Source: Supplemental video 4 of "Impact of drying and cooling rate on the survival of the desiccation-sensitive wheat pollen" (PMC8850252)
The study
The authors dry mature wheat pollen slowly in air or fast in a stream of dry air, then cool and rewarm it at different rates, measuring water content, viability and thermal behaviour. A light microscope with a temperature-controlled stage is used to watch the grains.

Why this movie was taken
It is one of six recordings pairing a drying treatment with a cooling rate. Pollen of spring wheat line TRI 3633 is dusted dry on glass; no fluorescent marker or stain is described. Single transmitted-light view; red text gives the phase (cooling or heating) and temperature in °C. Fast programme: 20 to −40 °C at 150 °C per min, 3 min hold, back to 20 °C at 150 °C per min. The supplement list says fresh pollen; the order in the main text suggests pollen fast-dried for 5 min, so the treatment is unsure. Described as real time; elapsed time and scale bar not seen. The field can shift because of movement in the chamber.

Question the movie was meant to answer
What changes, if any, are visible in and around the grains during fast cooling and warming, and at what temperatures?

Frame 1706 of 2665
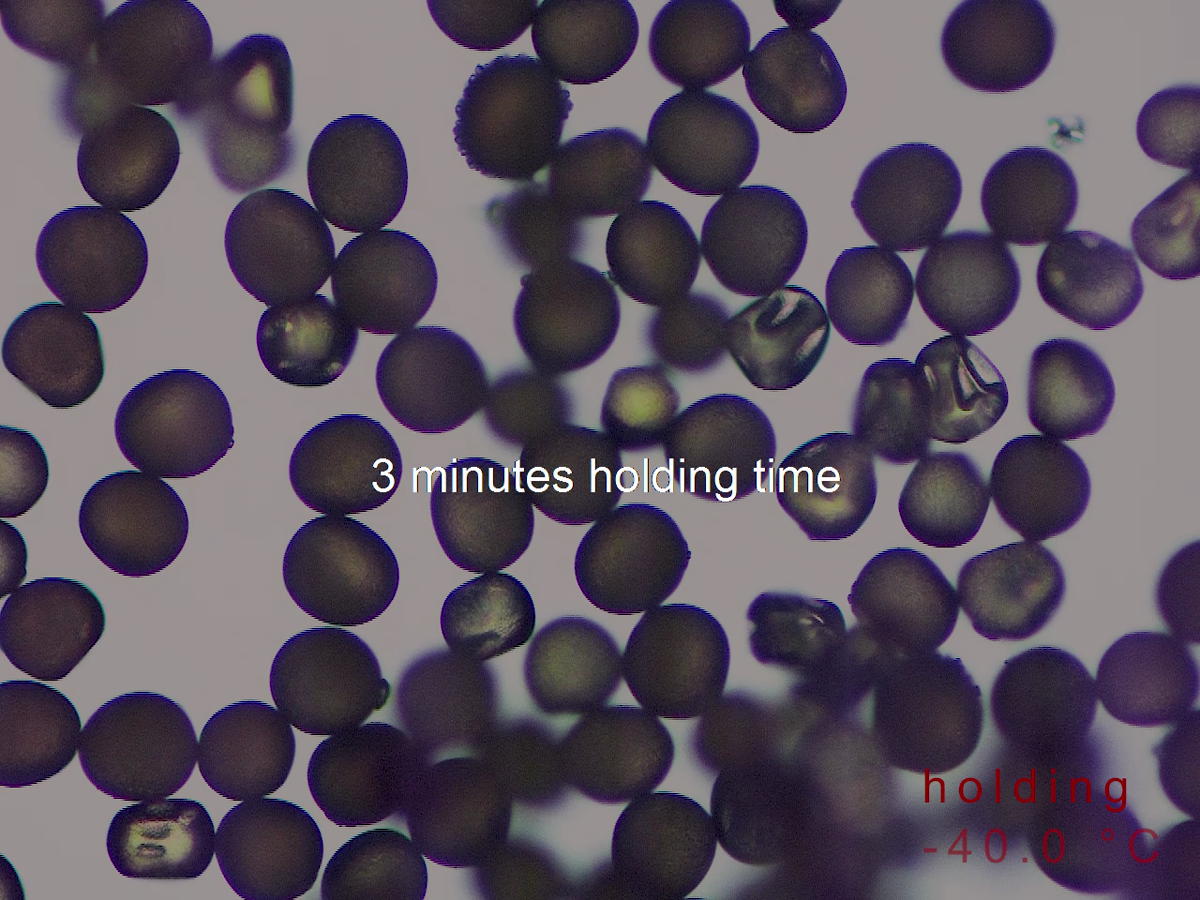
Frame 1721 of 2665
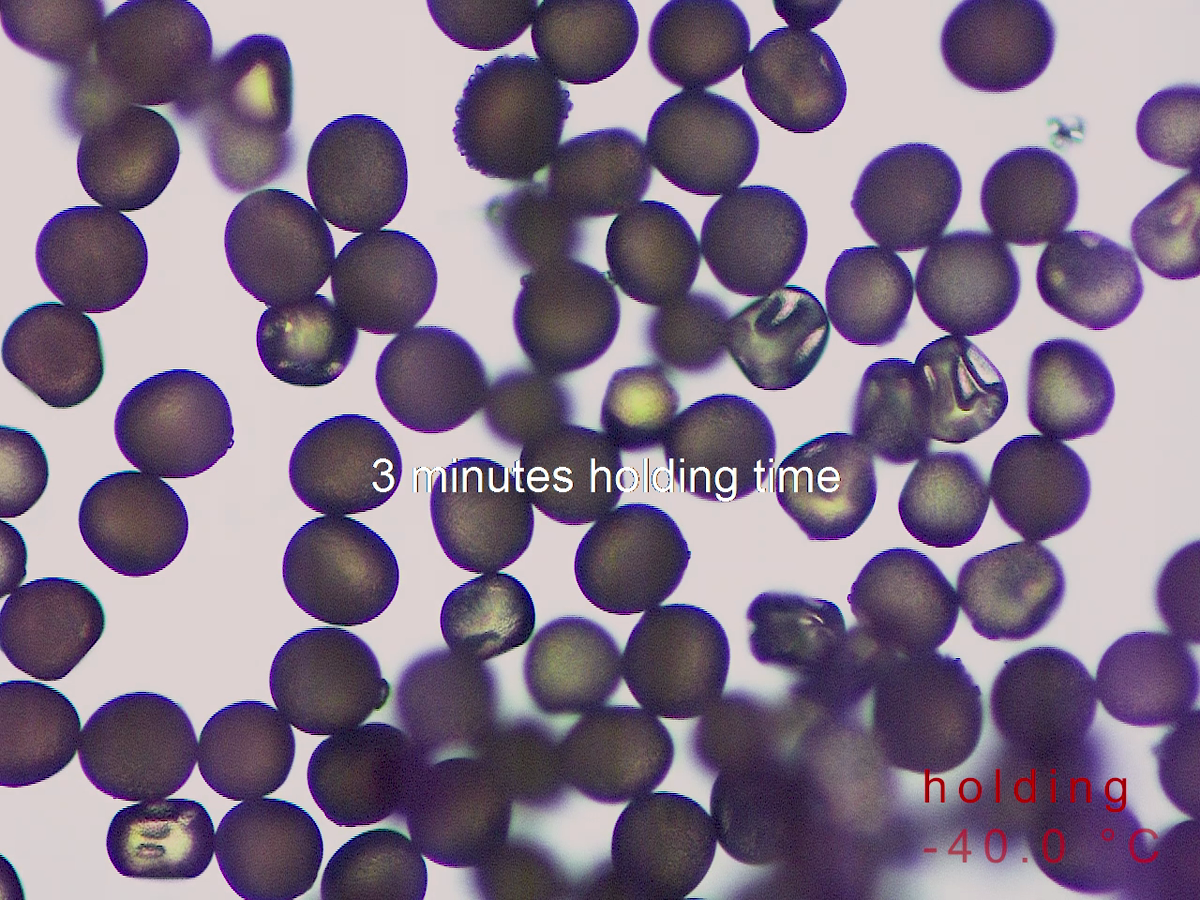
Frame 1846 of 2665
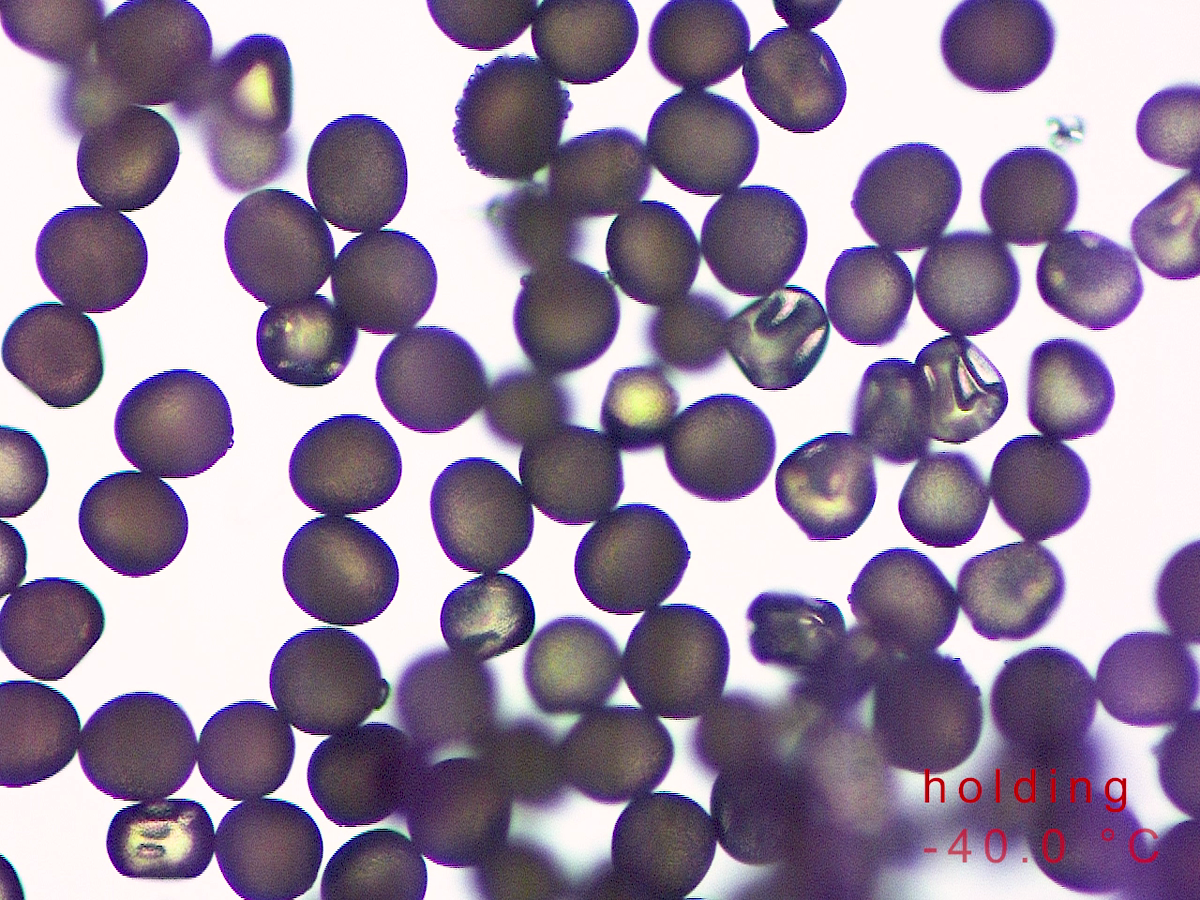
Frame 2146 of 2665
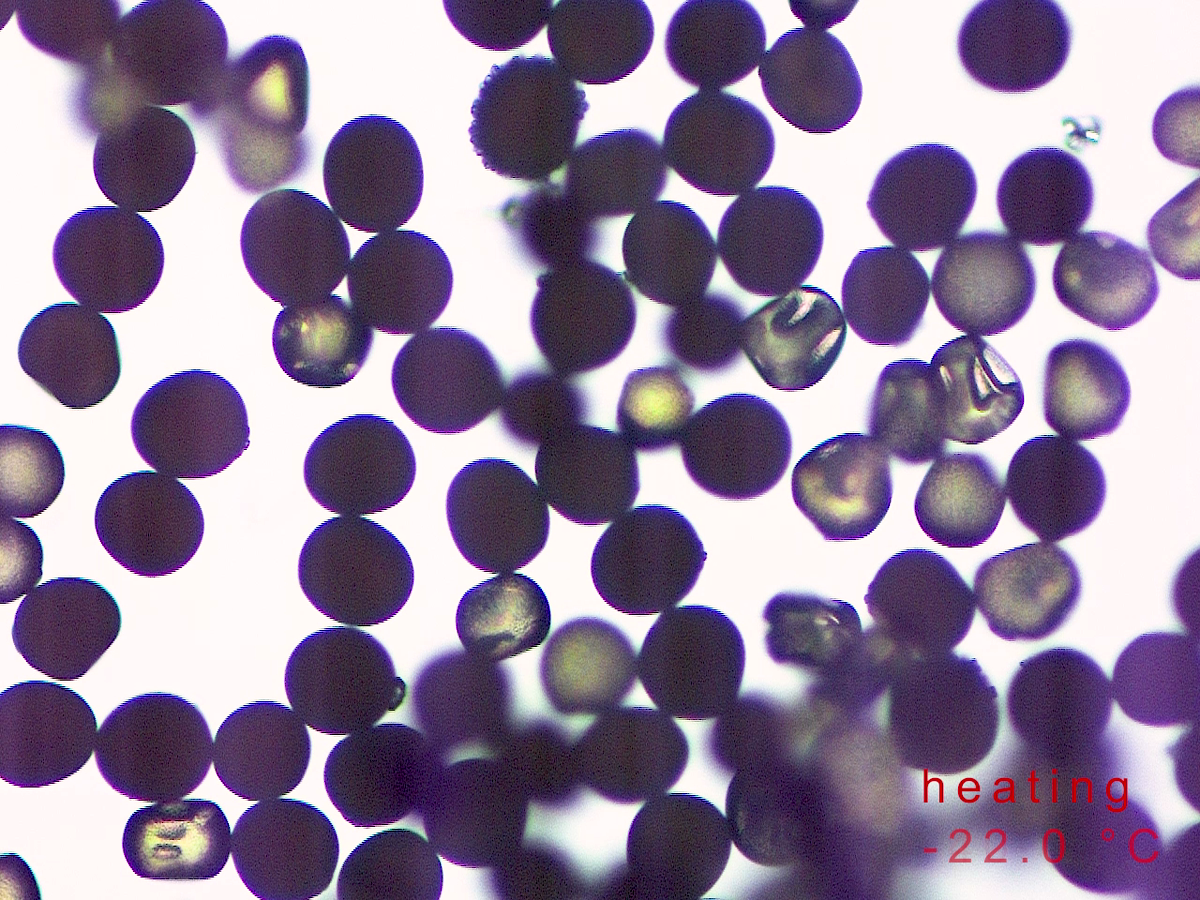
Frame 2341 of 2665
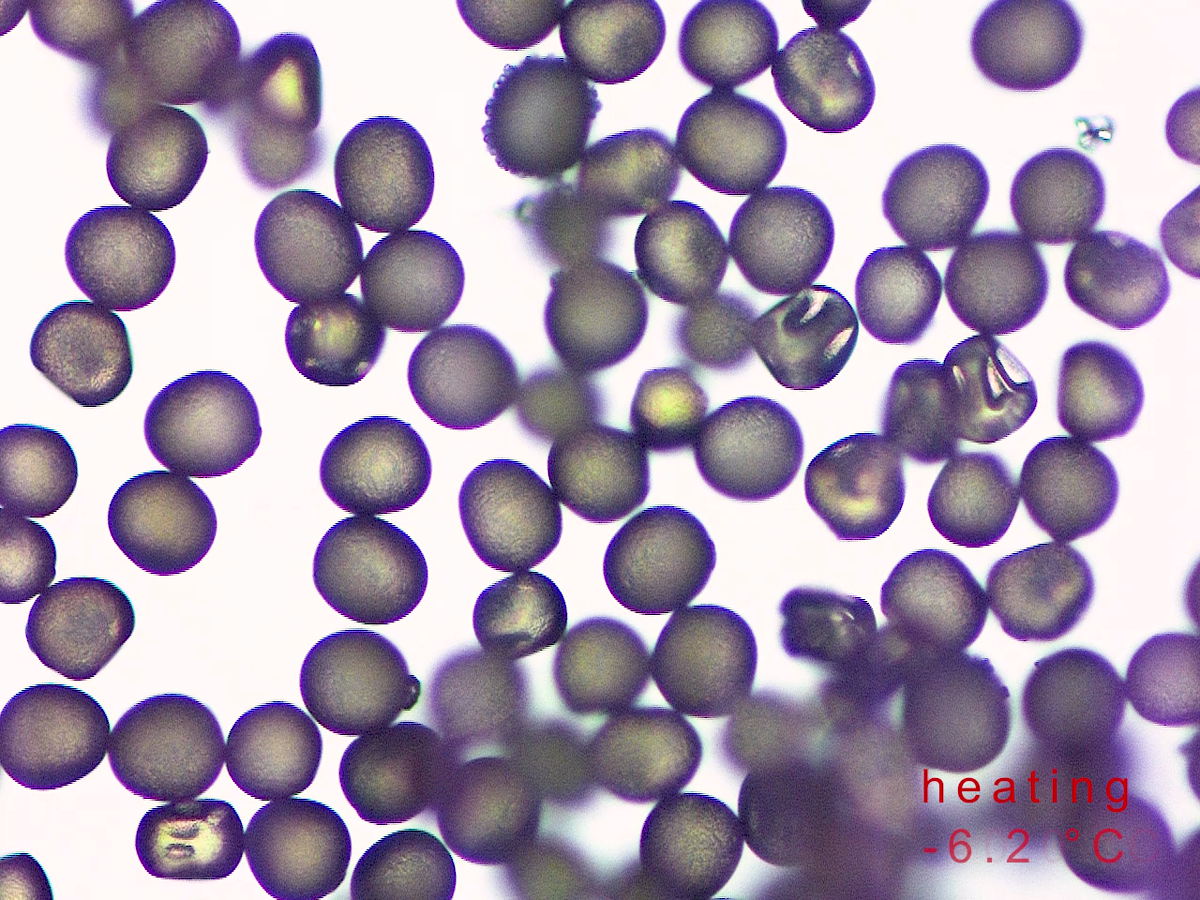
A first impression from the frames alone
Frozen grains blacken a second time while warming, with no lag-phase scatter like the first dulling. Seen: grains that look frozen at −40 °C only become dull. They turn almost black between captions of about −30 and −22 °C, while the glass, creased grains and pale plump grains do not change. Inference: rewarming causes a separate ice event. Either fine crystals coarsen, or water trapped in a stiff sap crystallises late. The narrow caption range suggests a mobility threshold in the sap, not chance nucleation. If this rearrangement tears membranes, part of the injury may occur during warming and could be reduced by faster warming.

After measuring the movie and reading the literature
Frozen wheat pollen turns black again while warming
Plump wheat pollen grains held at −40 °C turn nearly black while being warmed, an event the source paper already reports and attributes most likely to small ice crystals merging; in this one movie, grains that dulled earlier tended to blacken later, which the paper does not mention and the other movies do not settle.

No test here sees crystal size or heat release in these grains, so the cause is inferred. What is seen: plump wheat pollen grains dull one by one during the −40 °C hold, become almost black on rewarming, and clear on thaw. All 35 grains I tracked blackened, half-way at captions of about −28 to −22 °C, but I chose them on a frame where they were already black. Seven of 7 pale or creased comparison grains, also hand-picked, did not change in those frames, so lamp, focus and frost are poor explanations. A clear dulling step was measured in 23 of 32 grains; three blackened with almost no measured dulling.

Tracked grains blacken in 3 of 3 other movies with freezable pollen: 9 of 9, 4 of 4 and 8 of 8. By eye, fully dried pollen does not in 2 of 2 movies. One of the positive movies, file 1, was warmed at 1 °C/min, so fast cooling is not required.

Two parts of the reader's claim weaken. The picture refreshes about once a second, so temperature is known to about 2.5 °C at best. Captions also disagree across movies: file 3 is darkening under '−40 holding', and 2 of 4 grains in file 2 are half-dark before heating starts. A narrow mobility threshold cannot be read from them. Second, the grains do differ in timing. Later dulling went with earlier blackening (rho −0.80, n=23; −0.67, n=32). This is significant in 1 of 4 movies, with the same sign but only 4-9 grains in the others, and some grains break the order. Water content could drive both timings.

Recrystallisation of fine ice is the best explanation, about 70%. The published mean shift with rate, −32 to −19 °C, fits it, but those fast-run values are interpolated with wide spread, and file 3's captions point the other way. Late crystallisation remains possible: the calorimetry has small humps near −30 to −27 °C, in another line. Partial melting is not excluded. The colour test was inconsistent. Injury from blackening is untested.

The source paper reports the event, shows it in Fig. 4, plots it in Fig. 5 and discusses devitrification against the favoured recrystallisation. Oocyte work opened in a check reads ice seen on warming the same way. The main finding is therefore already in print; only the order of dulling and blackening, in one movie, is left.

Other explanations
1. Late crystallisation (devitrification) on warming, about 17% as main cause, possible contributor. For: calorimetry at 10 °C/min has small upward humps near −30 to −27 °C in pollen dried 1-5 min, labelled possible revitrification; three grains with little prior dulling. Against: different wheat line and rate; no such hump evident in the fresh curve, though fresh pollen blackens.
2. Partial melting or gas bubbles changing contrast, about 10%. For: melting is broad, −32 to −3 °C, overlapping the window. Against bubbles: darkness clears at thaw. Melting is not excluded.
3. Lamp, exposure or focus, under 2%: comparison grains steady through 1946-2146. Brightness of some did change across the earlier cut, so the dulling amplitude is less safe than the blackening.
4. Frost on the glass, about 1%: same objection.
5. For the order effect: grain water content as common cause of both timings, untested and at least as likely as any direct link.

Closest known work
PMC8850252 (source, opened): same event and same preferred cause; lacks per-grain timing. PMC3338624 (opened at passages), nearest other opened paper: mouse oocytes, internal ice appearing during warming read as recrystallisation, at higher temperature when warming is shorter; differs in organism and cryoprotectant. PMC5042431 (abstract only): mouse embryo flashing on cooling. PMC4000207 (abstract only): nematodes darken on freezing, intracellular ice by electron microscopy. Mazur et al. 2005 and Seki & Mazur 2008 not opened, known only as cited. Left as new: the within-movie order of dulling and blackening, n=23, one movie.

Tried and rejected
Colour as a crystal-size test: blue/red optical-density ratio, dull to black, 1.19 to 0.84 (main), 2.54 to 2.42 (file 1), but 2.46 to 2.77 (file 2, opposite direction); flare and near-zero blue make it inconclusive. Lamp or exposure. Position. First-pass dulling times at frame 1566 dropped as they coincide with the fade. Threshold temperature and activation energy not derived because captions and pictures disagree between movies. File 2's unfrozen comparison grain also fell 6% (193 to 182), file 1's 1%. Search for the order effect found nothing in open titles and abstracts. Not run: traces in files 5 and 6, and an unbiased automatic census of all grains.

